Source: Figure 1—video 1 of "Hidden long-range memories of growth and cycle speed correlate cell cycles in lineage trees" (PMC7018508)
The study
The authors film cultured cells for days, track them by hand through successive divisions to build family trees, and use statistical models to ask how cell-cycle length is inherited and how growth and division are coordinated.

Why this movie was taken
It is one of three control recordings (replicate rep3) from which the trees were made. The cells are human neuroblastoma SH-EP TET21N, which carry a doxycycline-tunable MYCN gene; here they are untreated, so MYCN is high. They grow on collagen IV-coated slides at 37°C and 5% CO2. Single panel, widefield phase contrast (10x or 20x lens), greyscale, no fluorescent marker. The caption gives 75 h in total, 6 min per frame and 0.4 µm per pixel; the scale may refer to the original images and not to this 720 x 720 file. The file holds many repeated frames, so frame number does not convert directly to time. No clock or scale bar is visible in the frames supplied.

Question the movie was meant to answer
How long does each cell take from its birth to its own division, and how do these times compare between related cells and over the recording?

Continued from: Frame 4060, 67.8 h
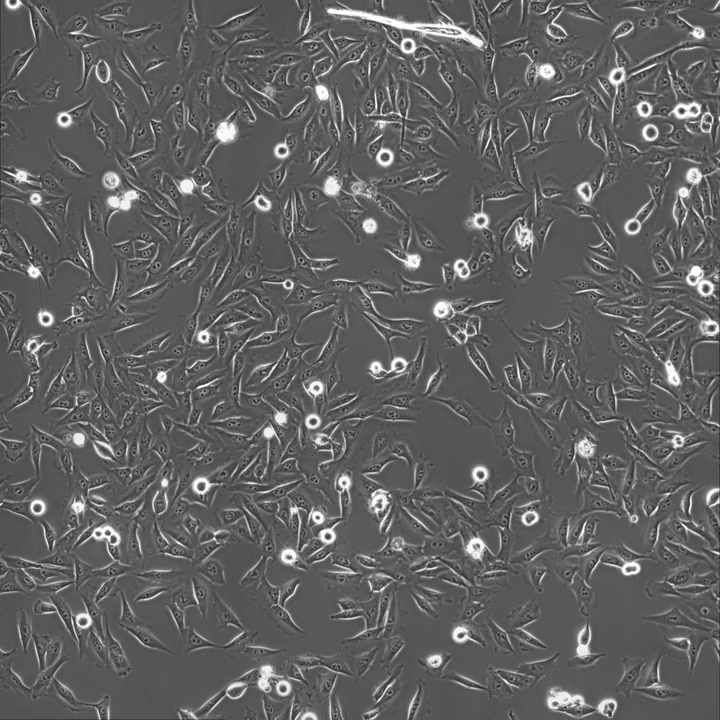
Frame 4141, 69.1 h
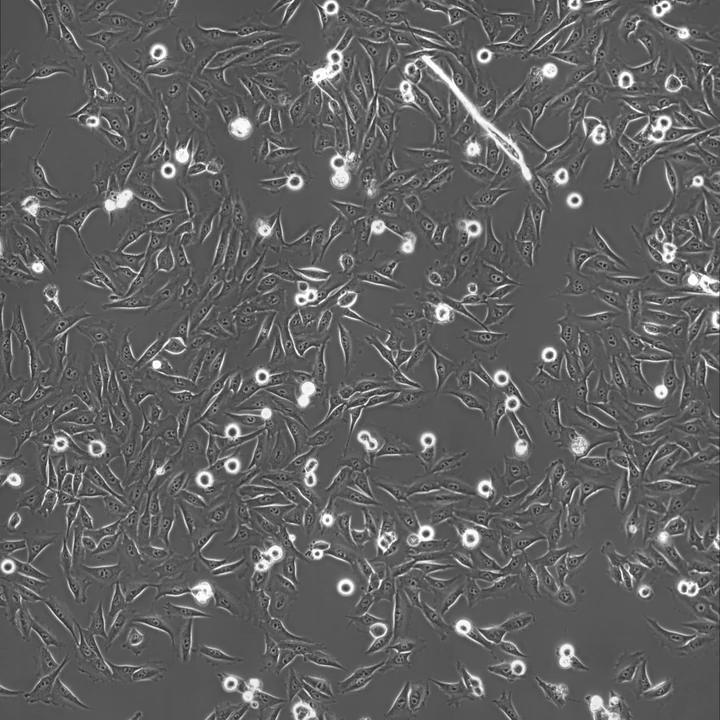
The cells are still cycling asynchronously, and beside the open channel on the right side of the culture they show both the start and the end of mitosis. A spindle cell shortens to an oval and then a sphere, probably as it weakens its adhesions and tenses its cortex; two cells lower along the channel also round. Farther right, two neighbouring spheres become doublets close together, then ruffle and flatten. That timing could reflect shared ancestry or chance.

A bright multilobed figure dims and gives way to ruffled, spread cells, probably daughters of a vigorously blebbing division. This strengthens the case against reading a lumpy outline as death, so my dying-cell calls based on shape alone should be held loosely. Nearby, however, a dumbbell-shaped cell becomes compact again without clear daughters, so cleavage is unproven, and a bright sphere persists on its spread neighbour throughout, fitting loose attachment or death.

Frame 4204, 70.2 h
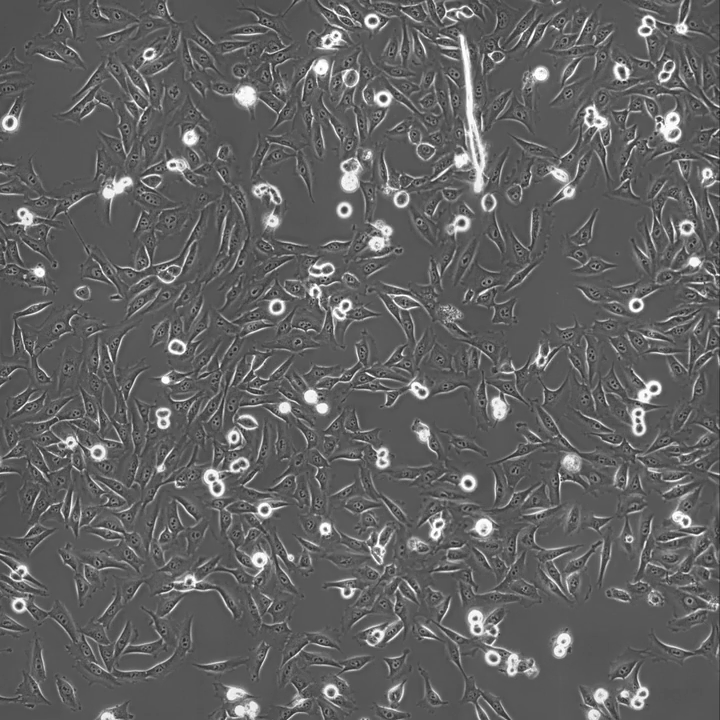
The cells left of the channel are still entering and completing mitosis, and two neighbours go through the whole sequence. One cell shortens from a spindle to an oval, then a sphere, and ends as a doublet. The other draws its body into a sphere, leaving a long, thin process behind, probably a retraction fibre, and also ends as a paired figure. Nearby, an older sphere becomes a curved, lobed body, probably a blebbing division, though its daughters have not spread.

Beside the channel, three rounded cells in a row cleave within about a quarter of an hour, and a fourth, a spindle between them, rounds just afterwards. The middle doublet and this new sphere then draw into one bright clump, so it holds two dividing neighbours rather than one pair of daughters. Such near-synchrony could reflect kinship or chance.

One cell very probably dies: a bright, lumpy body loses its contrast and collapses into a flat, granular remnant, as expected when a blebbing cell's membrane fails. No daughters appear, making this better evidence of death than lumpy shape alone.

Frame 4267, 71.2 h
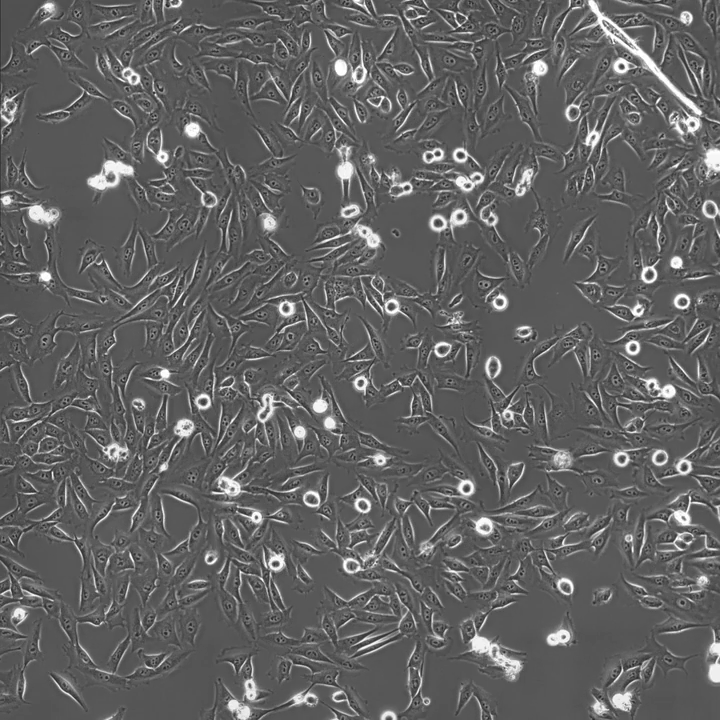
The attached cells are still entering and completing mitosis around the open ground on the right. At its left edge, a star-shaped cell draws in and stays spherical, very probably mitotic entry. Across the gap, a sphere cleaves into a doublet that soon loses its smooth outline and becomes small and ruffled, probably as it starts re-forming adhesions. Higher up, a sphere becomes a tight doublet just as a neighbour appears beside it as a new sphere; kinship or chance could explain this timing.

The flat, granular remnant shows no recovery, strengthening the death reading. Another bright body becomes a long, lumpy mass without spread daughters; it may also be dying.

A large bright body leaves its place among the attached cells and travels steadily across the culture without spreading, so it is probably a detached cell or clump carried by the medium. Such transport can remove a branch or bring in strangers. A small ruffled cell also appears on bare substrate, probably settling there, since no mother is visible.

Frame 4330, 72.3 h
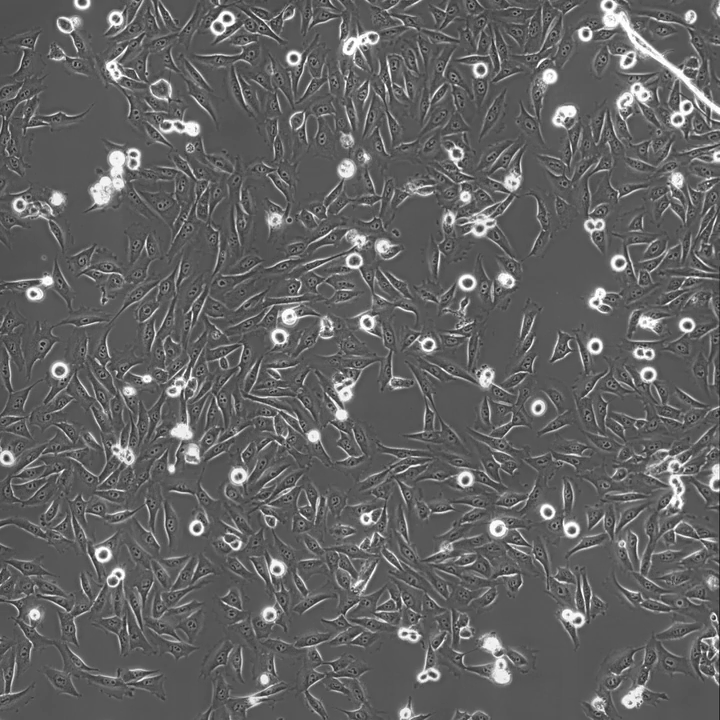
The cells beside the open ground on the right are still completing mitosis, and two near neighbours go through it almost in step. One is a lone spindle that shortens to an oval, becomes a sphere with a thin trailing process, and ends as a doublet. The other draws in its spread body, stays round, and cleaves slightly earlier. Kinship or chance could explain this.

At the opposite edge, a sphere, probably the star-shaped cell that rounded earlier, cleaves, and its doublet later becomes small and ruffled. Lower down, another goes from oval to sphere to ruffled pair, probably as adhesions begin re-forming. New spheres appear nearby, so local crowding is not stopping mitotic entry.

Higher up, two adjacent spheres become a single four-lobed cluster, probably two neighbouring divisions, which shows how a multipolar-looking figure can arise without a multipolar mother. The long, lumpy mass contracts to a compact bright body without daughters, strengthening the death reading; the flat granular remnant also persists.

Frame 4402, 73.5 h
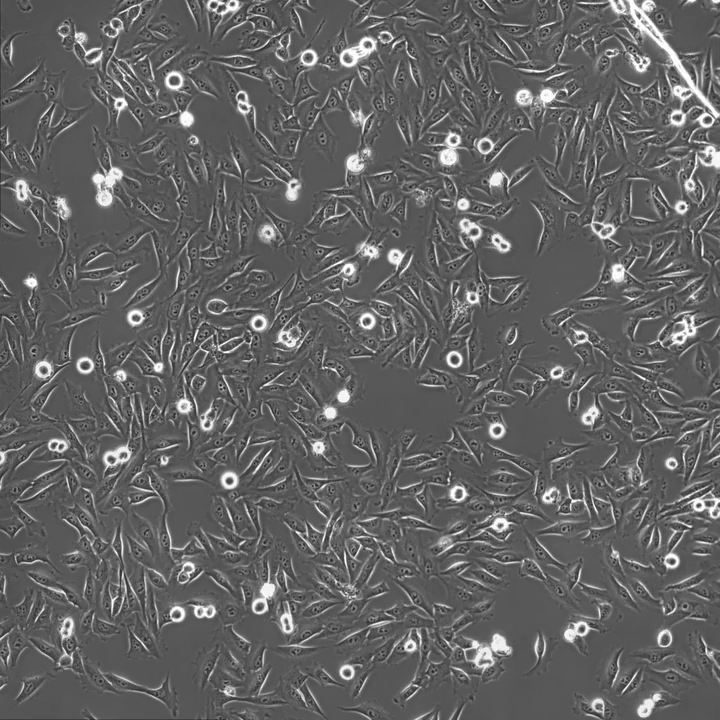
The cells are still dividing above the central hole, where differences in mitotic timing show clearly. One cell draws into a sphere while keeping a thin trailing process, then cleaves into a tight doublet that has not respread; farther left, another tethered sphere does the same. A sphere between the doublet's site and the hole cleaves earlier, and its paired, ruffled cells begin to flatten, probably re-forming adhesions in early G1. Yet two spheres nearby stay round throughout. A longer mitosis, delayed chromosome alignment or poor attachment could explain this. Two fresh cells round late, so mitotic entry continues despite crowding.

A large bright body, probably from the upper-left cluster, crosses the culture, pauses against another bright body and moves on without spreading. This supports loose, detached material in that cluster. The flat granular remnant persists without recovery.

Strand cells beside the central hole shift away, so it widens: migration still redistributes the cells, and the culture has not become confluent.

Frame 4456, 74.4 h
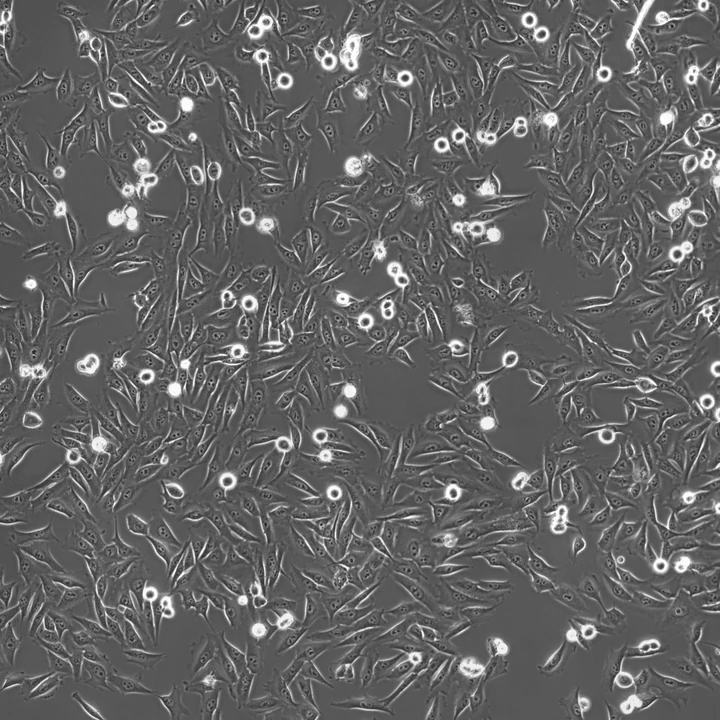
The cells are still entering and leaving mitosis around the gap right of centre, with outcomes differing even between neighbours. Of four rounded cells lined up at its upper left, the right-hand two cleave into doublets close together while the left-hand two stay round; kinship or chance could explain the pairing. At the lower left border, another sphere elongates, cleaves, then ruffles and flattens, probably as its daughters re-form adhesions in early G1. Nearby, a spread cell draws into a sphere with a thin trailing process, very probably a fresh mitotic entry.

A bright, granular body leaves the gap's upper-left border and crosses to its right side without spreading, so it is probably a detached, dying cell. The flat granular remnant persists without recovery.

Mitosis therefore continues near the recording's end, with open substrate left. Daughters born now will divide unseen, so complete cycles alone would over-represent fast cells.

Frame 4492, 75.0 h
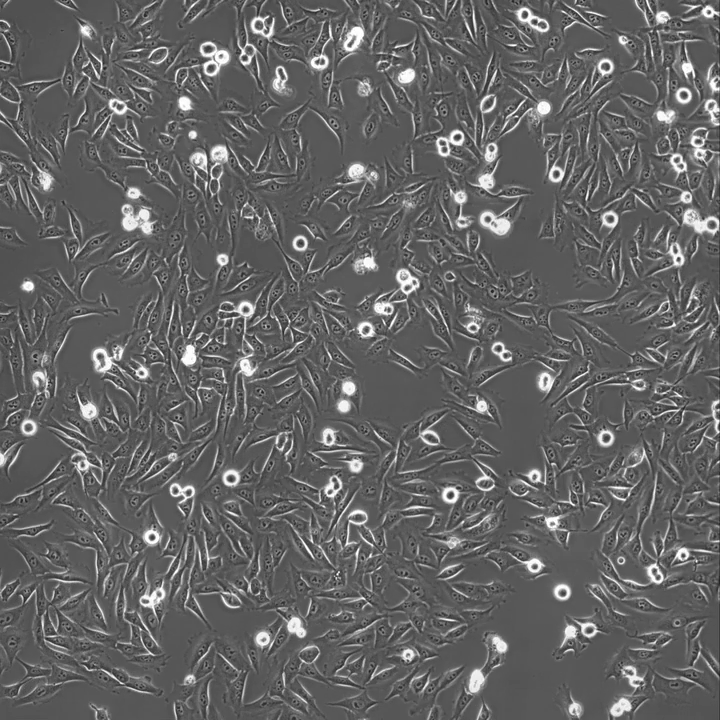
The patch's cells are still dividing and dying side by side as the recording ends. In its upper part, two neighbouring oval cells cleave, the left before the right, and the resulting pairs stretch along the same axis as their spindle neighbours, probably regaining adhesion. Just to their right, a sphere cleaves and its small, ruffled daughters begin flattening, probably entering G1. The granular cell touching it instead loses its contrast and collapses into a flat, speckled remnant, very probably through membrane failure. This repeats the earlier death sequence, and shows that opposite fates can occur in direct contact.

Lower down, a sphere between long processes stays round for most of the interval and ends as a ruffled pair, while another remains round beside a flattening doublet. The large bright body at the patch's left changes from two-lobed to round and back, probably a loose clump turning rather than a division. Gaps remain, so the culture ends proliferating and short of confluence.

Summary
SH-EP TET21N cells grow as spread, migrating spindles, round up for mitosis, cleave and respread. High MYCN is known to favour growth and cycle entry, but this movie has no low-MYCN comparison. About twenty attached cells at 0 h became about 250 by 47.3 h and well over 500 by 75.0 h. Arrivals contributed from the first hours: floating round cells landed, and several then cleaved and spread, so division within the field does not explain the whole rise.

Mitoses were asynchronous across the culture throughout. Cells packed into aligned patches from about 47 h, yet still rounded and cleaved inside them (58.9–67.8 h). Migration repeatedly closed and reopened gaps, and the culture ended short of confluence.

Some rounded cells gave no daughters. A few very probably died, collapsing into flat granular remnants (70.2 and 75.0 h) or ending as lasting bright bodies (67.8 h). A lumpy outline alone did not settle fate, because some lumpy cells flattened into probable daughters. Each six-minute image is repeated six times throughout, so the labelled times can be used to time events.

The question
This movie, as I saw it, answers in part. One mother rounded at 26.5 h and cleaved 48 minutes later. Of her two daughters, born at 27.3 h, one rounded again after 14.8 h but disappeared, probably detached, before cleaving; the other probably rounded after about 16.2 h. Adding the mother's 48 minutes suggests cycles of about 15.6 and 17 h, close to the 17.1 h mean (SD 3.1 h) reported for TET21N (PMC9822260). One sister pair gives no correlation and no trend over the recording. Near-synchronous neighbours (60.4, 70.2 and 72.3 h) fit kinship or chance equally, because arriving cells mix families. Continued mitosis in crowded patches excludes a complete arrest there, not slower cycles. A full answer needs tracked lineages across all frames, and correction for cells that detach or are born too late to divide in view.

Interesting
1. Mitotic cells probably detach and resettle. A rounded daughter vanished within eight minutes (42.8 h), and floating spheres landed and cleaved (2.1 and 10 h). Other mitotic cells kept thin processes that may hold them in place (65.2 and 70.2 h). Adhesion loss at mitotic entry is known (PMC9106588), so how much anchorage remains may decide whether daughters stay beside kin. I am fairly sure of the landings, less of their source. A nuclear label and a raised collagen IV density, with floating cells counted, would test it.

2. Dying cells lost contrast and collapsed flat, once while touching respreading daughters (70.2 and 75.0 h). This could be secondary lysis after apoptosis, or primary necrosis. I am fairly sure of death, not of its type. Caspase-3/7 and membrane-permeability dyes, with and without doxycycline, would test the type and its dependence on MYCN.

3. Cells that cleaved had been round for roughly 45–70 minutes, whereas some neighbours stayed round for over three hours and turned solidly bright (60.4 h). Death or loose attachment best explains the latter; delayed chromosome alignment could explain intermediate cases. One cell that stayed round for most of an hour became a blebbing mass (67.8 h), which may be death in mitosis. I am moderately sure. Histone H2B and membrane reporters would show which cells are mitotic.

